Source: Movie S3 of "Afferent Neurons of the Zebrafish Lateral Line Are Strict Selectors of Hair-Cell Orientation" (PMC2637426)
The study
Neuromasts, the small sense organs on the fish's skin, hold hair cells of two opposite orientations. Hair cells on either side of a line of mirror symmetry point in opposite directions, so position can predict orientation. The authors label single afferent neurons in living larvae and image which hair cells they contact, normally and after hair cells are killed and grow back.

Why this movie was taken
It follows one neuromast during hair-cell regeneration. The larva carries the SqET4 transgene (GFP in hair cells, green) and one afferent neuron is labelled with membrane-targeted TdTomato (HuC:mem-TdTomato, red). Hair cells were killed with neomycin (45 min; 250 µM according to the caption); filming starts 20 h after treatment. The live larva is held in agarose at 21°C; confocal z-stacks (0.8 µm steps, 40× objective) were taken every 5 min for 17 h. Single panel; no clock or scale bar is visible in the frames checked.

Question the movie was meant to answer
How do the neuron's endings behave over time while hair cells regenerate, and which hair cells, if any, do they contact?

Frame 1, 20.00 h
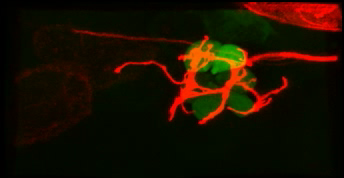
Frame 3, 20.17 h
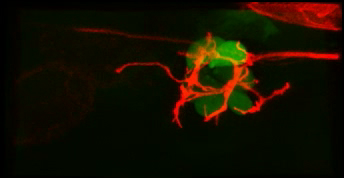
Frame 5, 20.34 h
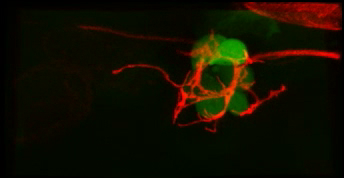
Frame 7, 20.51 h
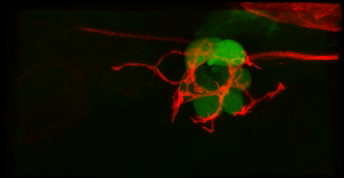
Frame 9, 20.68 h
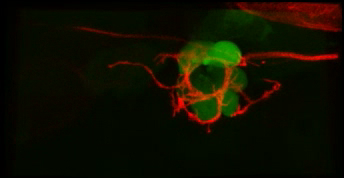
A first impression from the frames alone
A GFP-positive cell outside the cluster changes from a flat, angular patch to a club shape and loses its tapered link to the neuromast. Seen: at 20 h the cell is a faint, irregular patch. By about 24.5 h a tail tapers toward the brightest hair cell. By about 27-29 h the cell has a compact body and a thin neck reaching the neuromast edge. From about 33 h the narrow end stands clear, and by 35-37 h the cell is an isolated club with mottled, GFP-poor spots. Its signal holds or rises while the older hair cells dim, so common bleaching does not explain it. Known: skin-derived ionocytes enter neuromasts in other work, usually in pairs. Inference: it could be an ionocyte precursor, a cell leaving the neuromast, another skin cell that expresses the trap line, or a phagocyte. Loss of the link could be active withdrawal or stretching as the cluster moves away. The background names only hair cells as GFP-positive.

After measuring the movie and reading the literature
Glowing cell beside a recovering neuromast changes shape
In one larva, a single green cell beside a recovering sense organ changed from a broad patch to a club and ended a few micrometres from the green hair cells, but what the cell is, whether it was ever attached and why it separated cannot be told from this movie.

Two checks changed my reading, so they come first. Movie S4, the 3-D view of the end state, does not show the lone cell in a separate layer. In the true edge-on views its centre is shallower than the hair-cell centre in 2 of 2 passages, but the depth ranges overlap. And when the gap opened, the cell's tip moved 7 px away while the cluster edge moved 3 px, so the organ sliding away is not enough.

What is seen, in 1 cell of 1 larva: a GFP-positive cell outside the hair-cell cluster in all 201 segmented frames (139 + 62). It changes from a broad patch to a club. Between frames 33 and 89 its right edge draws in by 23 px, and between frames 41 and 89 its lower edge drops by 23 px, while a red disc beside it keeps position and size. Drift alone should have moved both. The early outline is nevertheless cut by the field until about frame 137, and once whole the cell changes little (79x39 to 86x33 px).

The green outlines touch in projection until about frame 170, then stay apart in 32 of 32 frames, ending about 13 px or 3 um apart. During opening the whole cell shifts 3 px and its length is unchanged apart from a brief dip; afterwards cell and cluster move left together. Before opening they also move together, which favours attachment, though the segmentation boundary partly imposes it. Support cells carry no label, so a gap from the hair cells is not proof of a gap from the neuromast.

Untested: cell identity, contact, and cause. The cell could be a skin ionocyte or another epidermal or border cell. Neuromast ionocyte progenitors are usually paired, crescent-shaped and invading (PMC11528218), which does not match well; phagocyte or departing cell remain possible. Brightness is no guide: the disc brightens too, from 1.5 to 33, but then dims to 13 while the cell holds, so focus explains only part.

The paper calls SqET4 GFP specific to hair cells. Figure 7 shows this cell, cropped and unlabelled, and about 4 of 8 SqET4 panels in Figure 6 have faint GFP outside the cluster, some before neomycin, so off-cluster GFP may be ordinary for this line. Movie S1 has no matching isolated cell. I keep one modest claim: one unidentified cell changed shape and came to lie apart from the hair cells; why is unknown.

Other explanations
1. Ionocyte progenitor entering or leaving (~12%). For: at the neuromast border, neck aimed at the hair-bundle region. Against: PMC11528218 describes crescent-shaped, usually paired, invading progenitors; here 1 cell, no division or entry seen.
2. Hair or support cell leaving (~8%). For: hair-cell trap line, depth overlapping the hair cells' apical part. Against: outside already at f1, larger than a hair cell, no bundle seen.
3. Phagocyte (~8%). For: dark spots, changing shape; macrophages enter neuromasts after neomycin (PMC7820375). Against: GFP diffuse through the cell, little travel in 17 h.
4. Cropping, tilt and z-drift as the whole cause of the shape change (~20%); certain as a contribution. For: top cropping to f137, stack face in S4, disc appearing only from ~f15. Against: fixed disc while the cell's edges move ~20 px.
5. Release or active withdrawal of a real attachment (~25%). For: tip moves +7 px against -3 for the cluster at opening; co-movement before. Against: whole cell moves too, length unchanged; no membrane marker.
6. Projection overlap, with the cluster sliding from beneath (~25%). For: superficial offset, cluster drift of ~80-90 px (different segmentations) while the disc is fixed. Against: overlapping depth ranges, tip movement, joint movement after f183.
Items 1-3 concern identity, 4-6 shape and link; they do not sum to one.

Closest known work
Nearest: PMC11528218 (opened, passages): skin-derived neuromast ionocyte progenitors at the border, crescent-shaped, in pairs, invading; mature skin ionocytes bigger and square. Same: a non-hair cell at the neuromast border that changes over time. Differs: one unmarked cell, no entry, ends apart.
PMC7820375 (opened, passages): macrophages after neomycin; differs in label and travel.
PMC12212647 (opened, passages): dendritic Merkel precursors changing shape in skin, mostly juvenile.
Not opened: PMC6459544, PMC8274849 (skin ionocytes, listings). Searches found no paper describing SqET4 GFP in skin cells. What is left as new: one time course of one unidentified cell.

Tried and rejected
Withdrawn after checking: the claim of a clean depth gap (views used were not edge-on) and the claim that the cluster's movement made most of the gap (the f165-201 endpoints hid the tip's +7 px at opening). Red-disc tracking by updated template slid onto neurites and a matched filter failed in some frames; circle fits and correlation were used. Segmentation after f165 failed in checks and was redone. Rising brightness as new expression is not supported: the disc also brightens, but it later dims to 13 while the lone cell stays at ~29, so focus does not explain all of it. Dark spots as a late feature: rejected.

